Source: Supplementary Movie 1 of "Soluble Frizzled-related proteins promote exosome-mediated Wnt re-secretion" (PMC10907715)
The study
The authors use cultured cells and Xenopus embryos to ask whether Wnt-binding proteins, such as secreted Frizzled-related proteins (sFRPs), affect how cells take up Wnt and release it on exosomes.

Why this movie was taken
To follow Wnt3a in receiving cells live. Mouse L cells making mCherry-Wnt3a were co-cultured (3:2) for 1 day with human HEK293 cells expressing sFRP2 and the exosome marker CD63 fused to both pHluorin and mTagBFP. Red is mCherry-Wnt3a; blue (mTagBFP, pH-insensitive) is total CD63; green (pHluorin, dark at acidic pH) is CD63 in a neutral environment, such as outside the cell. The colours are inferred from the fluorophores; overlap of red and blue looks magenta, of red and green yellow. Confocal, one frame every 3 min, clock 0 to 57 min. Scale bar 10 µm. No cell or structure is labelled; whether frames are single planes or projections is not stated.

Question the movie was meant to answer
Where is Wnt3a relative to CD63 in the receiving cells, and do the position and colour of individual puncta change over time?

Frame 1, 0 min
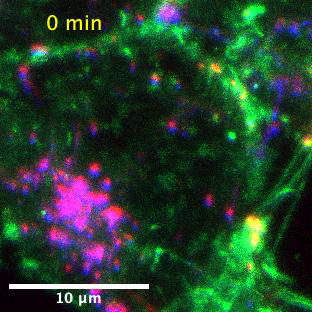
The HEK293 receiving cell at the centre has already taken up Wnt3a made by L cells in the co-culture and concentrated much of it in acidic CD63 compartments. HEK293 cells make the CD63 reporter but no mCherry-Wnt3a, so Wnt3a inside them must be imported; the neighbours in view also carry CD63 reporter, so no L cell is identified here. CD63 is a tetraspanin that cycles between the plasma membrane and late endosomes, where it also enters the intraluminal vesicles. These vesicles are degraded in lysosomes or, if the multivesicular body fuses with the surface, released as exosomes. The pHluorin tag reports the pH on the luminal or extracellular side, while mTagBFP follows CD63 throughout.

Mid-experiment, after a day of co-culture, a dense cluster, probably juxtanuclear, holds Wnt3a and mTagBFP with almost no pHluorin, as expected for late endosomes or lysosomes. Scattered puncta nearby carry the same pair; Wnt3a sits about 0.3 µm to the same side of CD63 in nearly all of them, suggesting channel offset rather than separate domains. Along cell borders and thin fibres, pHluorin marks CD63 at neutral pH, and a few Wnt3a spots coincide with it. These could be surface-bound Wnt3a, early endosomes or released vesicles; one frame cannot say. The movie will test whether individual puncta move between these places and change pH.

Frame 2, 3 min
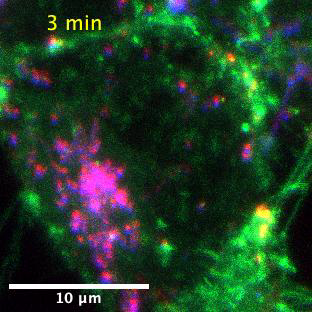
The receiving cell keeps two Wnt3a pools with different mobility. Once the shift shared by the whole field is discounted, the Wnt3a spots with neutral CD63 along the cell borders hold their spacing, as expected if they are anchored at the surface or docked beneath it. Several acidic Wnt3a/CD63 puncta in the cytoplasm are no longer where that shift would put them, while others appear elsewhere, including one near the border. Late endosomes typically travel micrometres along microtubules within seconds to minutes, so at 3 min sampling I cannot match these individually, and some may have changed focal plane.

The cell margin beside the acidic cluster has also drawn in by roughly 1–2 µm, exposing bare space crossed by faint fibres; the cluster moves with it, remaining acidic. One spot in the cluster now carries pHluorin with Wnt3a and mTagBFP, perhaps a less acidic endosome or overlapping structures, but not evidence of release.

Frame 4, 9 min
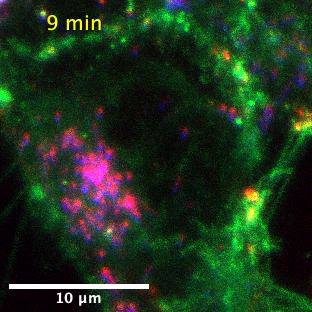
The receiving cell is contracting while its surface-associated Wnt3a stays put locally. The paired Wnt3a/neutral-CD63 spots at its corner junction with a neighbour keep the same spacing, but that junction has drawn inward about 1 µm relative to spots higher on the border. My earlier idea that all border spots hold their spacing was therefore too broad: local anchoring in a deforming margin fits better.

At the opposite border, one composite spot resolves into two. One stays with neutral CD63; the other, apparently with Wnt3a, may be the spot now about 2 µm outward, though transfer is unproven.

The cluster spot that retains pHluorin with Wnt3a and mTagBFP persists through 9 min, making chance overlap less likely and a less acidic endosome more plausible. Other cluster members remain acidic but look more separate, from dispersal or a focus change. Acidic puncta now sit beside a neutral CD63 spot at the border without visibly gaining pHluorin, so proximity alone shows no fusion.

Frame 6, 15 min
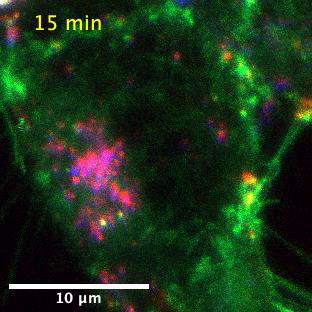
The receiving cell keeps most of its imported Wnt3a acidic while a second, less acidic compartment appears in the cluster. The spot that retained pHluorin is still there at 15 min, but from 12 min a second spot lies beside it, and the two separate from about 1.0 to 1.3 µm. One endosome may have divided, a neighbour may have lost acidity, or a second may have entered focus; 3 min sampling cannot decide. Both lie inside the cell, so neither is evidence of exosome release.

Near the neighbour's border, acidic Wnt3a/CD63 puncta that lay within 1 µm of a neutral CD63 spot are probably those now about 2 µm inward, still without pHluorin. That fits a visit without fusion, perhaps with transport back along microtubules.

The corner junction has drawn in another micrometre, with its paired Wnt3a spots still together, and the strand to the neighbour looks straighter, suggesting continued tension. Outlying acidic puncta have thinned, through clustering or a focus change.

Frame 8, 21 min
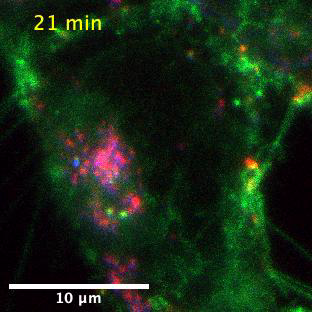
The receiving cell keeps its neutral compartments inside the acidic Wnt3a cluster for another 6 min, so they are not brief flickers of pH. The two pHluorin-bearing endosomes close from about 1.3 to 1.0 µm, so the separation I noted earlier was not sustained and does not favour division. Both now look richer in pHluorin relative to Wnt3a, which could reflect rising pH, Wnt3a loss or a focus change.

At the cluster's flank, a CD63 punctum with little Wnt3a shows no pHluorin at 15 min and gains a faint signal by 18 to 21 min. Its strong mTagBFP moves only about 0.4 µm or less per frame, so this is probably one object whose lumen is starting to lose acidity. A lone Wnt3a punctum near the upper border also gains pHluorin by 18 min and keeps it at 21 min. If it is the same object, its lumen has become less acidic or it has met the surface; substitution by another punctum remains possible.

Near the neighbour's border, an acidic punctum again lies about 1 µm from neutral CD63 without gaining pHluorin. The margin beside the cluster has drawn in further, while the corner junction's paired Wnt3a spots keep their spacing.

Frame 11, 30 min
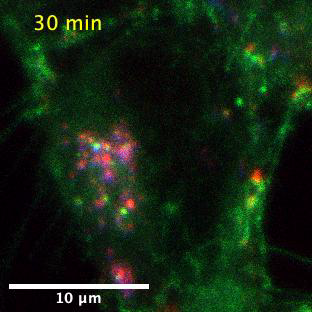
The receiving cell now holds more less-acidic CD63 compartments within its Wnt3a cluster. The Wnt3a-poor CD63 punctum that had only a trace of pHluorin at 21 min is bright by 24 min, having moved about 1 µm toward the main cluster, and stays bright at 30 min. Its lumen has probably lost acidity, or it has fused with a less acidic endosome; its position inside the cell argues against release. Another spot within the main cluster carries pHluorin by 24 min, and one more lies at the flank by 27 min.

The two earlier pHluorin-bearing endosomes separate to about 1.6 µm. One of them closes from about 1.2 to 0.7 µm on a Wnt3a-rich punctum between 24 and 27 min. That punctum has been equally bright for Wnt3a without pHluorin until now, and at 30 min shows a first trace, so leakage from the Wnt3a channel does not explain it. The acidic mass loosens into separate puncta, from dispersal or a focus change.

The pHluorin-positive Wnt3a punctum near the upper border may have travelled about 5 µm toward the neighbour's border, favouring a mobile endosome over surface anchoring. However, an acidic punctum nearby vanishes by 27 min, so that one may instead have gained pHluorin. The corner junction has shifted about 1 µm, with both Wnt3a spots still attached.

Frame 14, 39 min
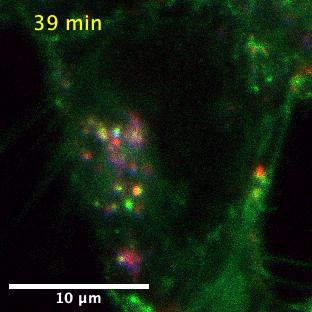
The receiving cell shows its clearest change so far from acidic to less acidic in a Wnt3a-rich compartment, and the change is gradual. The punctum with a trace of pHluorin at 30 min, when it lay about 0.7 µm from a pHluorin-bearing endosome, rises through 33 and 36 min to about three times that signal at 39 min, with Wnt3a still at the top of the display range. The neighbouring endosome remains distinct, now about 1.2 µm away, so complete fusion between the two is unlikely. Brief content exchange, proton leakage or reduced pumping could explain the change. A stepwise climb over 9 min is unlike fusion of a multivesicular body with the surface, which neutralises the lumen at once and gives a sudden pHluorin burst (PMC5839777), and its position among the cluster also argues against release.

Wnt3a puncta on the upper flank also gain pHluorin from 36 min, while the Wnt3a-poor CD63 endosome keeps it. The rest of the acidic mass thins. The corner junction's Wnt3a dims too, by roughly a tenth to a quarter against about a fifth in the cluster, so bleaching or a general focus change probably accounts for much of that thinning.

The margin and cluster draw in about another micrometre. Two pHluorin-bearing Wnt3a puncta lie near the neighbour's border at 33 and 36 min, so the mobile one can no longer be singled out; neither is clear at 39 min.

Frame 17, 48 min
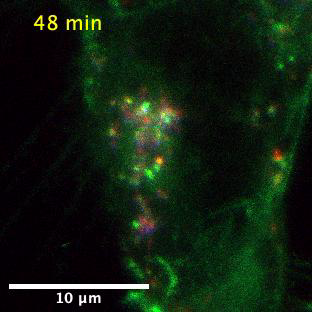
The receiving cell's shift to less acidic CD63 compartments now extends across its Wnt3a cluster. Clear pHluorin spots there number about 9 to 12 in these frames, against 6 to 8 at 30 to 36 min. The Wnt3a-rich punctum's pHluorin climbs further to 45 min and is still strong at 48 min, about 1.2 µm from its pHluorin-bearing neighbour, so this was not a passing overlap. The Wnt3a-poor CD63 endosome simply stays bright, as it has since 24 min, and puncta on the far flank gain pHluorin by 45 min. Bleaching of mCherry or mTagBFP could change the balance but not raise pHluorin; impaired acidification or less acidic endosomes arriving in focus could. The lower Wnt3a body stays largely acidic, although a spot at its edge brightens strongly in pHluorin by 42 min, so the shift is compartment by compartment.

Near the neighbour's border, a punctum with Wnt3a and pHluorin appears at 42 min, is drawn out at 45 min, and two lie about 1.1 µm apart at 48 min. Endosome fission is possible, as is movement of two endosomes. Relative to the corner pair, which holds, the margin beside the cluster draws in about another micrometre, while the margin farther below hardly changes. No release is visible.

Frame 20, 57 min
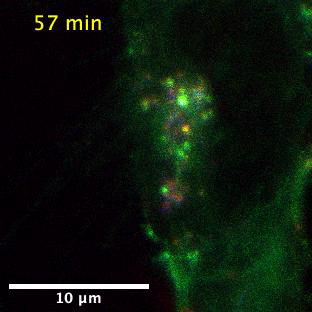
The receiving cell pulls its Wnt3a/CD63 compartments together while most keep their pH state. The bright Wnt3a-poor endosome at the top and the pHluorin spot on the lower Wnt3a body approach steadily, from about 8.5 to 6.5 µm. The pHluorin-bearing endosome between them closes on both ends by about a quarter, consistent with cell shortening. The Wnt3a-rich punctum beside it moves more than that, from about 4 to 2 µm from the top endosome, so transport of its own, perhaps along microtubules, probably adds to the shortening. Below them, curved surface CD63 bands gather into a Y-shaped junction, consistent with membrane folding as the cell retracts.

That Wnt3a-rich punctum keeps pHluorin to the end, although the distance to its pHluorin-bearing neighbour grows from 1.2 to 1.8 µm. That supports a change in its own lumen over overlap. The lower body remains mostly acidic. All three markers in the cluster dip at 54 min and partly recover, so focus contributed to the fading.

The possible fission pair disappears by 51 min, leaving its fate open; the corner pair is still together at 54 min, and by 57 min its Wnt3a-rich spot has simply left the field. Imported Wnt3a thus changes position and compartment pH, but no release is shown.

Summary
HEK293 receiving cells make the CD63 reporter but no mCherry-Wnt3a, so Wnt3a inside them originated in L cells. At 0 min, most of it sits in a probably juxtanuclear cluster with mTagBFP but almost no pHluorin, as expected for acidic late endosomes or lysosomes. A smaller pool coincides with neutral CD63 along cell borders. Scattered acidic puncta change position between frames, while a pair of border spots at a corner junction stays about 1.5 µm apart from 0 to 54 min.

The cluster then becomes less acidic compartment by compartment. One internal punctum carries pHluorin from 3 min, a second joins it by 12 min, and a Wnt3a-poor CD63 punctum rises from nothing at 15 min to bright at 24 min. A Wnt3a-rich punctum shows a first trace at 30 min, climbs until 45 min and keeps its pHluorin to 57 min, while the lower Wnt3a body stays mostly acidic. Meanwhile the cell margin and cluster draw inward, mostly before 48 min, and the compartments then close up lengthwise. All three markers dim across the field, probably through bleaching and focus change, so the gains in pHluorin run against the general trend.

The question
The movie answers this partly. Wnt3a lies mostly in CD63-positive acidic compartments inside the receiving cell, with a minority beside or within neutral CD63 at its borders (0 and 9 min). Puncta change position, although 3 min sampling leaves most tracks uncertain. Colour changes are clearest in the cluster: one or two clear pHluorin spots up to 15 min, but about 9 to 12 at 39–48 min. The best individual cases are the Wnt3a-rich punctum (30–45 min) and the Wnt3a-poor CD63 punctum (15–24 min). Both gain pHluorin over several frames, which argues for higher luminal pH, since bleaching of the other tags cannot create it; focus changes or substitution remain possible. No frame shows a punctum fusing with the surface or leaving. In HeLa cells CD63-pHluorin fusion signals last about 107 s on average (PMC5839777), so frames 3 min apart could also miss them. Release on exosomes is not demonstrated, nor is a role for sFRP2, as there is no comparison without it.

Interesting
Acidity loss accompanies cell retraction. In HT1080 cells, endocytosed exosomes lose pHluorin within 2–11 min as endosomes acidify (PMC7190671); here compartments gain it and keep it for up to about half an hour. This could be regulated endosome maturation, or light-induced stress impairing acidification and adhesion. I am fairly confident that both occur, but not that they are linked. Varying the light dose, imaging cells without sFRP2, and adding LysoTracker and galectin-3 reporters would separate these.

The corner junction holds two Wnt3a/neutral-CD63 spots while the margin deforms. They may be surface-anchored Wnt3a, perhaps captured exosomes, or docked endosomes. Their persistence is clear to 54 min, although they dim; their location is not. Brief extracellular acidification, which should quench exposed pHluorin reversibly, and surface labelling without permeabilisation would test this.

Neighbouring pHluorin-bearing compartments differ in Wnt3a content: at 39 min a Wnt3a-rich one sits beside a Wnt3a-poor one. This could reflect selective sorting, different ages or Wnt3a degradation. I am moderately sure of the difference, since bleaching and channel offset affect the ratio. Pulsed Wnt3a, faster volumetric imaging, Rab markers and protease inhibitors could distinguish these.

